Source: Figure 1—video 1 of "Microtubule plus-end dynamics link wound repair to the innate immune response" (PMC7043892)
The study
The authors use a short pulse (1–3 s) of a 405 nm laser to wound the epidermis of living young adult C. elegans, immobilised with levamisole, and film what happens inside the cell. The main epidermis, hyp7, is one large syncytium under the cuticle.

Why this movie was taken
It is part of the first description of these laser wounds. The worm carries dpy-7p::GFP::CAAX, a prenylated GFP that labels membrane in the epidermis (shown in grey). No other treatment is given. It is a single panel of the lateral epidermis, filmed by spinning disk microscopy. In this series the wound is generally made between the first and second time points, and each worm may be wounded one to three times. The caption says an asterisk marks the wound site; none is visible in the first or last frame. The printed clock (min:sec) runs from 00:00 to 20:00; about 81 distinct frames suggests roughly 15 s per frame (inferred). Scale bar 5 µm.

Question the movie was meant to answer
Does the distribution of labelled membrane change after a laser wound, and if so where and when?

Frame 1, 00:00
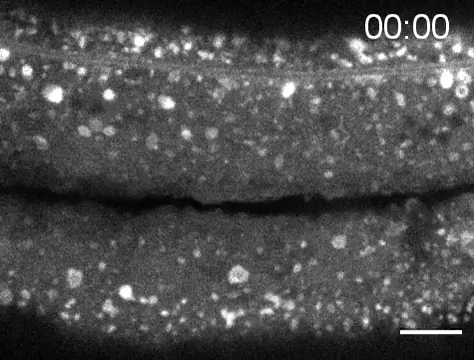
The main epidermis, hyp7, is a single syncytium that lies under the cuticle, secretes it and serves as a living barrier. A puncture therefore opens a cytoplasm shared by many nuclei, with no neighbouring cell boundary nearby to confine the damage. In other work, such wounds trigger a rapid calcium rise and actin recruitment, and repair also needs membrane to reseal the breach. The GFP::CAAX reporter carries a lipid anchor that inserts into the cytoplasmic face of membranes, so it can show whether plasma membrane or internal compartments reorganise around a laser wound.

At 00:00 hyp7 appears unwounded. Its labelled membrane forms a fairly even, finely grained sheet, probably the apical plasma membrane seen nearly face-on, with no local accumulation or gap that looks like damage. Many vesicles, from small puncta to bodies over 1 µm across, lie within the syncytium and crowd toward its dorsal and ventral flanks. A few appear as rings, as expected for label on a limiting membrane; these are probably endosomes or lysosome-related organelles, though the marker alone cannot identify them. The unlabelled lengthwise stripe is probably the seam, a separate epidermal tissue in which the dpy-7 promoter is largely inactive, with hyp7 on both sides.

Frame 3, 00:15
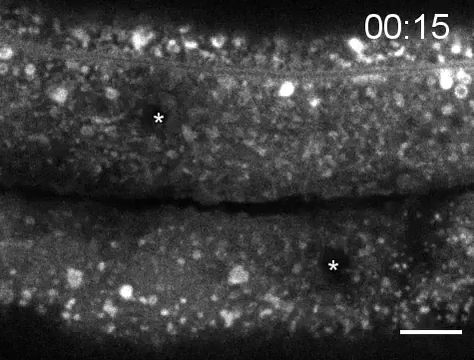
The hyp7 syncytium has now been wounded twice, once on each side of the seam, and its labelled membrane has been lost or bleached at both sites. Each asterisk sits in a GFP::CAAX-poor spot about 2 µm across, with a wider dimmed zone around it. The laser probably both ruptures membrane and bleaches GFP, so the dark spot alone does not measure the hole. No labelled membrane has gathered at either wound yet, so any recruitment is slower than this first interval.

The disturbance reaches several micrometres beyond the spots. Large vesicles near both sites have disappeared from view, and the even sheet has become coarser and patchier, especially across the first wound's side. On the other side, vesicles far from the wound keep their positions and shapes, which argues against whole-worm movement. Locally, the epidermis may have shifted in depth as pressure was released, exposing a different layer, or its internal membranes may have begun to reorganise; one plane cannot separate these.

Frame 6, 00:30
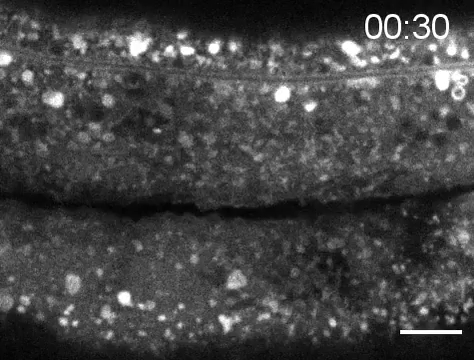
The first wound now holds a compact GFP::CAAX-positive spot, roughly 0.7 µm long, inside what was the most depleted area, after allowing for a small shift of the whole epidermis. This could be the first labelled membrane to gather at the breach, such as a vesicle or a fold of plasma membrane at the damaged site. A vesicle simply drifting into the plane would look the same, so its persistence and growth are the test. The second wound shows no comparable spot, so recruitment is not yet a shared response.

Both depleted zones have become mottled and less distinct. Lateral diffusion of lipid-anchored GFP from intact membrane probably helps refill the bleached area, so this does not by itself show resealing. Away from the wounds, large vesicles look brighter and small rounded unlabelled gaps appear in hyp7, even far along the first wound's side. A slight change in the depth sampled explains these better than synthesis of new membrane.

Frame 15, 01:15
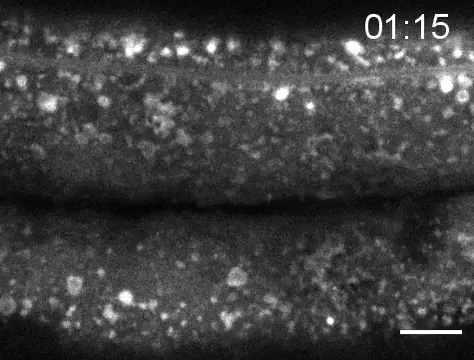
Hyp7 is now gathering labelled membrane at the first wound. The compact spot seen at 00:30 did not persist as such. By 00:45 a faint GFP::CAAX patch with a small unlabelled hole occupies its place, and by 01:15 this has become a brighter, lobed cluster about 2 by 3 µm. The cluster exceeds the surrounding membrane signal while nearby vesicles dim, so neither refilling of bleached membrane by diffusion nor a general focus change explains it well.

The added membrane probably comes from vesicles docking or fusing near the breach, from folding of the plasma membrane, or both; individual arrivals are not resolved. The hole could be the remaining opening or the lumen of a swollen compartment.

The second wound responds more weakly, with a lacy, mottled network replacing part of its depleted zone, so recruitment may be shared but uneven. Curved strands also appear farther along the first wound's side, although the blurring seam edges show that the imaging depth has drifted.

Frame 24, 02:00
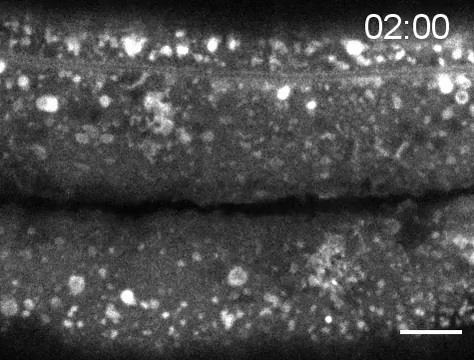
Hyp7 is now gathering labelled membrane at both wounds, so recruitment is a shared local response, with the second site lagging the first by perhaps half a minute. At the second wound, the loose network of 01:15 brightens progressively into a mottled, porous patch about 4 µm across. At the first, the lobed cluster keeps its place and 2 by 3 µm extent but gains GFP::CAAX signal, and its small hole persists. Some distant vesicles and the seam edge also look sharper, so refocusing adds some contrast, but it does not explain a network condensing at the wound.

The porous texture suggests clustered vesicles or folded, tubulated plasma membrane rather than a smooth patch; which of these it is, and whether the breach is sealed, cannot be read from this marker.

Between the wounds and beyond, the coarse membrane seen earlier looks more even, while a few short curved strands sharpen, one beside the first cluster. These may be tubules or membrane folds.

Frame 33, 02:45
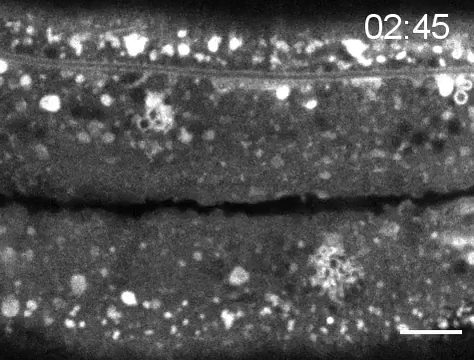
Hyp7 is consolidating the labelled membrane at both wounds, and new pockets open inside the first. There the cluster stays about 3 µm across but brightens. The original small hole is still present, though fainter. Less than 1 µm away a second, larger unlabelled pocket becomes distinct from 02:15, and a third, ring-bordered one appears at the cluster's edge; all are under 1 µm wide. Several pockets argue against reading the first hole as simply the remaining breach. They are more likely lumens of swollen vesicles, or folds of plasma membrane cut in cross-section, although one of them could still mark the breach. At the second wound, the patch keeps its 4–5 µm extent while its mesh resolves into bright walls around smaller pores, so the two sites now share an architecture.

The plane sharpened after 02:15, as the seam edges and distant ring vesicles show, so some of this detail is revealed rather than newly built. The same shift probably explains the rounded unlabelled gaps, perhaps organelles excluding the marker, and the fading curved strands far along hyp7. Neither wound visibly closes.

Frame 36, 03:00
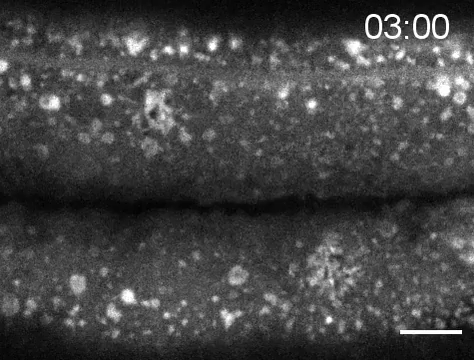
Hyp7 keeps its labelled membrane gathered at both wounds, with little sign that either patch has grown or closed in these 15 s. Most of the change comes from a shift in imaging depth: the seam edges and the lengthwise lines along one flank blur together, and the rounded unlabelled gaps far from the wounds vanish all at once, which supports reading them as depth-dependent structures.

That shift is informative, because both patches remain recognisable in the new plane and so probably have some thickness. At the first wound, the larger pocket stays in place, about 0.7 µm wide and darker than before, so it too extends in depth. The original small hole can no longer be made out and the ring at the edge is faint; both may lie in another plane. At the second, rounded pores look more like slits between short strands, within the same 4–5 µm. This suits stacked vesicles or a folded, tubulated membrane, but the pores may simply be cut differently, so fusion cannot be inferred. A rounded body about 1.5 µm across is now clearer beside the first cluster; whether it arrived or came into focus is unresolved.

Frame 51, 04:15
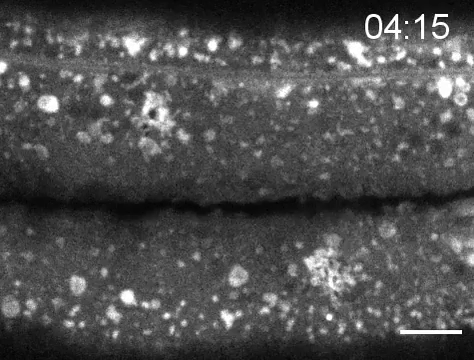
Hyp7 is now building up and condensing labelled membrane at both wounds. Over 75 s the second wound's loose strands thicken and brighten into a convoluted mass. Its densest part is 3–4 µm across and its slits narrow, while the outer branches become less prominent. The first cluster gains signal too, by about a third against nearly two fifths at the second, so it has not yet reached a plateau. Slightly sharper seam edges show that focus contributes, but the bright puncta nearby change much less, so GFP::CAAX is probably still being concentrated at both sites. Continued vesicle delivery or tighter folding of plasma membrane would both fit.

At the first wound the larger pocket persists as a round hole about 0.75 µm across inside an increasingly bright rim, with smaller pockets at its edge. Its constant position and width suggest one stable structure rather than passing vesicles.

Rounded bodies over 1 µm across lie against both patches, but neither visibly merges. Most large vesicles farther away stay put, so any supply is more likely from small vesicles or the adjacent plasma membrane.

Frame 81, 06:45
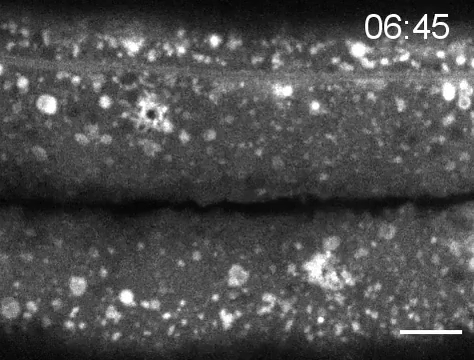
Hyp7 keeps compacting labelled membrane at the second wound, while the first settles into a more ordered structure around a stable centre. At the second, the convoluted strands fill in and brighten until about 05:30. The outer branches then retract or leave the plane, leaving a dense mass about 4 by 3 µm with few open slits. Surrounding puncta do not brighten in parallel, so tighter packing of vesicles or folds, with or without further delivery, is more likely than focus alone. The rounded body beside it stays separate, so it has not visibly supplied membrane by fusing.

At the first wound, a round unlabelled hole just under 1 µm wide stays central throughout, with a bright rim and short radiating strands. This persistence makes the remaining breach or a damaged core plausible again for this hole, though not for the smaller pockets around it; a stable vacuole lumen would look the same. The hole does not visibly close.

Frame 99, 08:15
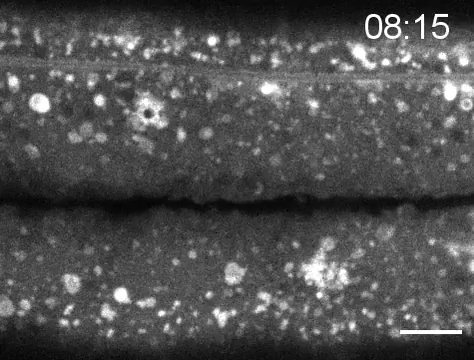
Hyp7 has largely stopped building up labelled membrane at the wounds, though one small vesicle now travels to the second. This very bright vesicle, about 0.5 µm across, has sat among the flank puncta since 00:30. From 07:30 it moves about 2 µm toward the wound in 45 s, while neighbouring puncta stay within about 0.2 µm of their places, so it is being transported rather than carried by body movement. At 08:15 it lies at the edge of the dense mass. This is the first visible approach of a single vesicle, but arrival is not yet fusion.

That mass keeps its roughly 4 µm width and lacks a central hole; a short arm of it reaches the rounded body on its seam side. At the first wound, the loose radiating strands shorten and the small pockets between them become harder to see, leaving a thicker, more continuous GFP::CAAX rim. The central hole stays about 0.75 µm wide. Packing of folds or fusion of neighbouring vesicles could smooth the rim. In other work an actin ring forms around epidermal wounds (PMC7855202); this marker cannot show whether one underlies it. Large vesicles keep their arrangement, and those near the first wound move slightly away as the epidermis stretches lengthwise, so they are not converging.

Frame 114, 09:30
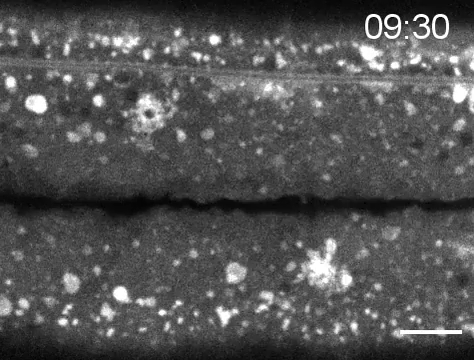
Hyp7 is still remodelling the membrane at both wounds, so the plateau I described at 08:15 was premature. The small vesicle that reached the edge of the second mass is no longer distinguishable at 08:30. It may have fused or docked against the equally bright mass, or left the plane. The rounded body on the seam side, dim until now, brightens by about a quarter between 09:15 and 09:30, just as a thick neck joins it to the mass. A comparable body and a large vesicle nearby barely change, so focus alone is a poor explanation. Labelled membrane may have flowed between body and mass, or the body may have moved into the plane; content mixing is not shown. A bulb at the mass's opposite edge also brightens from about 08:45. The core itself is now too bright on this display to tell whether its slits truly fill in.

At the first wound, the smooth, thick rim gives way to a broader, granular collar with small pockets and short outward strands, which weakens the idea that it had fused into a continuous ring. Its central hole persists but is slightly narrower, about 0.7 µm, and less dark, as membrane encroaching on it would make it; a small depth change could do the same. Distant large vesicles still do not converge.

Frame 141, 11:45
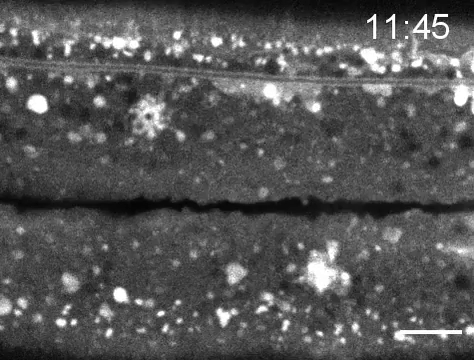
Hyp7 is slowly narrowing the first wound's central hole while trimming loose membrane around it. The hole goes from about 0.7 µm wide at 09:30 to about 0.5 µm at 11:45, and it becomes less dark. The change is gradual and continues through small focus changes, so real infilling is likely, although the width is nearing the resolution limit. A loop on the collar's outer side thins to a curved strand and is gone by 10:30, leaving a compact rosette about 3 µm across with short GFP::CAAX-labelled spokes separated by small pockets.

A nearby vesicle points a thin tail toward this collar from about 09:45, and by 11:30 the tail appears to reach it. This is probably a membrane tubule lasting at least two minutes, much longer than a passing flicker. The vesicle remains distinct, and the direction of any transfer is unknown.

At the second wound, the total labelled signal changes little after 09:45 while its fringe shortens, so membrane is probably being rearranged rather than added; the core is too bright on this display to judge its packing. The seam-side body's neck is indistinct at 10:15–10:30 and visible again later, so the join at 09:30 does not establish fusion.

Flank vesicles sharpen and unlabelled gaps reappear, so a depth shift contributes to the finer detail.

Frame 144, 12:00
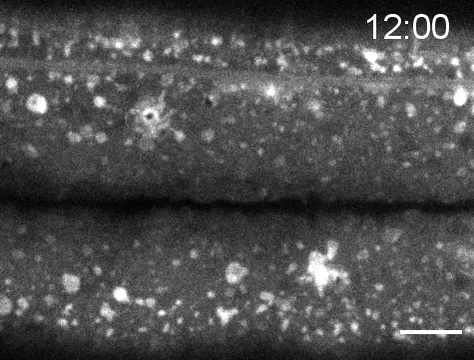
Hyp7 probably changed little in these 15 s. The optical plane moved instead: the seam edges and lengthwise flank lines blur together, and the distant unlabelled gaps fade. The new section still shows how the two wound assemblies are organised in depth.

At the first wound, the rosette's small pockets become indistinct, but the central hole is still there, about 0.5 µm wide inside a tight, bright GFP::CAAX rim, with fine spokes reaching outward. It is no wider than at 11:45, even though earlier sections with similarly blurred seam edges, around 07:00, showed a hole of about 0.8 µm. The narrowing is therefore unlikely to be only an effect of depth. The hole spans some depth, as a breach, damaged core or vacuole might. The nearby vesicle's tubule remains visible, reaching the spokes.

At the second wound, the core remains dense and has no comparable hole, but short arms project from it and the seam-side lobe stays connected. Some of the fringe that seemed trimmed may thus lie at another depth. Branched arms suit folded or tubulated membrane, although rows of clustered vesicles would look similar. Large vesicles nearby keep their places, with no sign of convergence.

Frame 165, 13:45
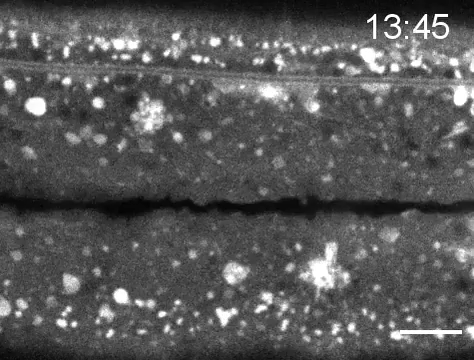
Hyp7 fills the first wound's central hole with labelled membrane. The hole narrows to about 0.4 µm at 12:15, is barely visible at 12:30 and is gone by 12:45. The seam edges stay about equally blurred over this time, so the plane hardly moved and refocusing is a poor explanation. When the plane sharpens again at 13:45, a granular, lobed cluster about 3 µm across occupies the site, still without a hole. Together with the slow narrowing before 12:00, this makes real infilling likely; whether the breach is sealed remains unknown. The tubule from the nearby vesicle still touches the cluster's edge at 12:30–12:45 and then becomes indistinct, but this does not show that it supplied the membrane.

At the second wound, the core stays dense and its seam-side lobe straightens. A thin process 2–3 µm long projects from the opposite side from 12:15 and is shorter by 13:45, which suits a dynamic membrane tubule or fold.

Far from the first wound, a vesicle shows a tail about 4–5 µm long at 13:15, reduced to roughly 2 µm by 13:45. It is probably a transient tubule, perhaps pulled along the cytoskeleton, so tubulation alone is not evidence of delivery to the wound.

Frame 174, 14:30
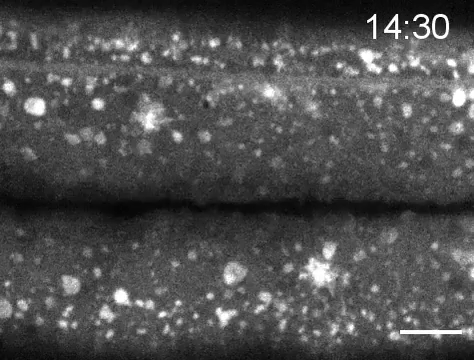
Hyp7 holds its gathered membrane at both wounds, and the first wound stays filled. Until 14:15 that cluster keeps its granular, lobed form. At 14:30 the plane shifts, blurring the seam edges and flank lines and hiding the unlabelled gaps. In this section too no central hole returns; the site shows a bright, off-centre GFP::CAAX core with fine spokes. Absence of the hole in both kinds of section supports infilling, but filling with membrane does not prove a seal.

At the second wound, the core stays dense, but at 14:30 the seam-side lobe looks like a rounded body almost separate from it. That again favours a docked vesicle or a fold over completed fusion.

Vesicle tubules in hyp7 are short-lived but not uniform. The distant tail, first seen at 13:15, has retracted by 14:00, and the large vesicle beside the second wound extends a roughly 2–3 µm process away from the wound in a single frame at 14:00. A tubule pointing away argues against directed delivery by that one.

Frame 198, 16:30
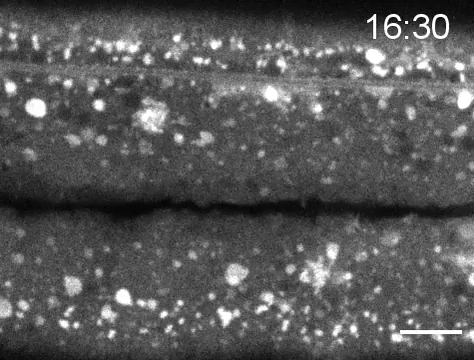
Hyp7 keeps the first wound filled with labelled membrane while the assembly at the second begins to loosen. At the first, the off-centre core and its spokes give way from 15:30 to a rounded, granular cluster about 2.5–3 µm across. No central hole returns, even as the seam edges and flank lines sharpen and the unlabelled gaps reappear by 16:30. Absence of the hole in both kinds of section strengthens the case for infilling, though not for a seal.

At the second wound, the dense core opens from 15:30 into branched arms and clumps spanning about 4 µm, and is dimmer by 16:30. Many nearby vesicles stay bright or brighten, so general bleaching is unlikely; membrane may be unfolding or being retrieved, although a different section could contribute. The seam-side body remains distinct, with a thin link at 16:00.

A vesicle near the first cluster becomes lobed from 15:30, suggesting contact between vesicles or a change in shape, without visible delivery to the wound.

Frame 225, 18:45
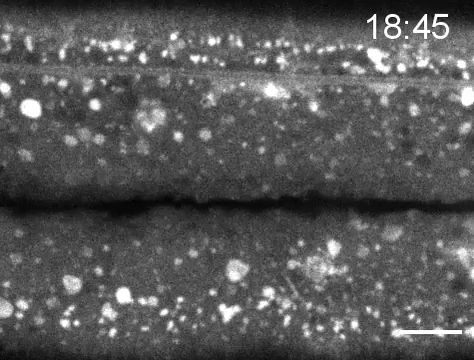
Hyp7 is now dispersing part of the membrane it gathered, at both wounds. The loosened core at the second becomes a star of GFP::CAAX-labelled arms by 17:30, spanning about 4–5 µm. Several arms end at small vesicles that had lain separate from it, so tubules or folds may bridge mass and vesicles. From 17:45 the arms shorten and dim, leaving a granular mesh by 18:45. The first cluster loses even more, over a quarter of its signal above the surroundings between 16:30 and 18:45, and becomes a lobed, heart-shaped patch about 2.5 µm across with small pockets but no round hole. The flank lines and unlabelled gaps stay visible and the surrounding membrane stays equally bright, so neither refocusing nor bleaching explains this well. Unfolding into the plasma membrane, or retrieval by tubules and small vesicles, would both fit.

Thin tubules appear around the second wound. At 18:00 one about 4 µm long lies beyond the seam-side body; by 18:15 only a short, curved piece remains, and it is gone by 18:45. Another, on the flank side, persists from 18:00, so remodelling is active, but the direction of cargo is unknown. The seam-side body remains distinct and bright. The lobed vesicle near the first cluster becomes rounded, perhaps by fusion or separation.

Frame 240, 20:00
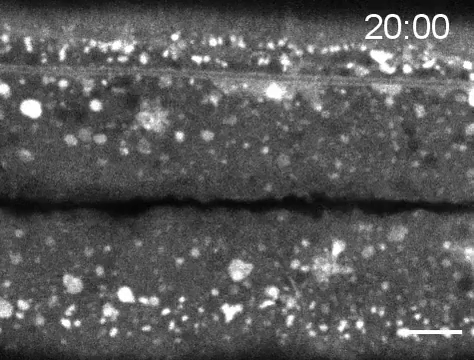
Hyp7 still holds labelled membrane at both wounds at 20 minutes, but clearly less than at its peak. At the second wound, the mesh condenses briefly into a brighter bar-like core at 19:15–19:30, which fades again by 20:00. The total signal there does not recover, so membrane is being rearranged within the patch while the amount stays level or drifts down. The seam-side body tapers toward the patch and seems linked again by 20:00, as docking, a fold or a tubule might look. The flank lines and most vesicles look much the same, so a large focus change is unlikely, though a small one could matter.

At the first wound, the heart shape gives way to a granular patch about 2.5 µm across with a spiky fringe; the former large hole does not return, and its signal is steady. The thin flank-side tubule persists but fades.

Overall, wounding redistributes labelled membrane locally: it gathers within about a minute, keeps building for several minutes, then remodels and partly disperses. Large vesicles never visibly converge, although one small vesicle reached the second wound, so small vesicles or folded plasma membrane remain likelier sources. The marker cannot show whether either breach is sealed.

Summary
Hyp7 is a syncytial barrier epidermis, so a laser puncture must be repaired within one shared cytoplasm. GFP::CAAX, lipid-anchored to membranes, shows where membrane goes. Before wounding (00:00), hyp7 had an even membrane sheet and many vesicles. By 00:15 two wounds, one on each side of the seam, were depleted of label through rupture, bleaching or both. Labelled membrane then gathered locally: a cluster stood out at the first wound by 01:15 and a porous patch at the second by 02:00.

The assemblies diverged. The first organised around an unlabelled hole about 0.75 µm wide, which narrowed from about 09:30 and filled by 12:45. The second condensed into a dense, branched mass. Both lost signal late, most visibly from 16:30 to 18:45, while the surrounding membrane did not fade; neither recovered by 20:00. Probable sources are small vesicles or folded plasma membrane: large vesicles never visibly converged, but one small vesicle travelled to the second wound (07:30–08:15). In other work, calcium, actin and ESCRT-III act at such wounds (PMC7855202, PMC13762749); none is labelled here, and sealing cannot be judged.

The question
Yes: labelled membrane redistributes after wounding, locally at both wound sites. Comparing 00:00 with 00:15 shows initial loss of signal; 01:15 and 02:00 show accumulation above the surrounding level, which recovery from bleaching alone would not produce. Enrichment covers about 2–5 µm, remains strong at 08:15 and 13:45, and is weaker but present at 20:00.

The movie answers where and when clearly for this worm, with onset resolved only to about 15–60 s because early signals were faint. It answers how only partly: changing focus affects fine structure, the brightest core is saturated on this display, most deliveries are unresolved, and there is no unwounded or bleach-only control for this marker. A companion movie of GFP::RAB-5 shows endosomes clustering at a wound only around 10 minutes, so the early gathering here is probably not mainly RAB-5 endosomes. Two wounds in one animal do not establish how general the response is.

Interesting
1. The first wound kept a central hole for about ten minutes, then filled it; the last step (12:00–12:45) took place in an almost constant plane. The second never showed a comparable lasting hole. The hole could be a breach, damaged core or vacuole. I am fairly sure that it filled in this region, unsure what it was. Z-stacks with an extracellular dye or membrane-impermeant probe would test for an opening.

2. A small bright vesicle moved about 2 µm to the second wound in 45 s and vanished at its edge (07:30–08:30), and a rounded body brightened as a neck joined it to the mass (09:30). Either could be membrane delivery. I am sure of the movement and brightening, not of fusion. Faster volumetric imaging with a lumenal marker would test fusion, and endocytic markers with conditional dynamin inhibition would test the later loss of membrane.

3. Vesicles put out tubules, some far from the wounds or pointing away (13:15–14:30), one reaching the first wound's collar for over a minute (11:30–12:45). I am fairly sure they are dynamic, but not that wounding induces them: in the companion movie of unwounded epidermis, GFP::RAB-5 endosomes also show short elongated, tubule-like profiles. Unwounded controls with this marker and microtubule disruption would test dependence.

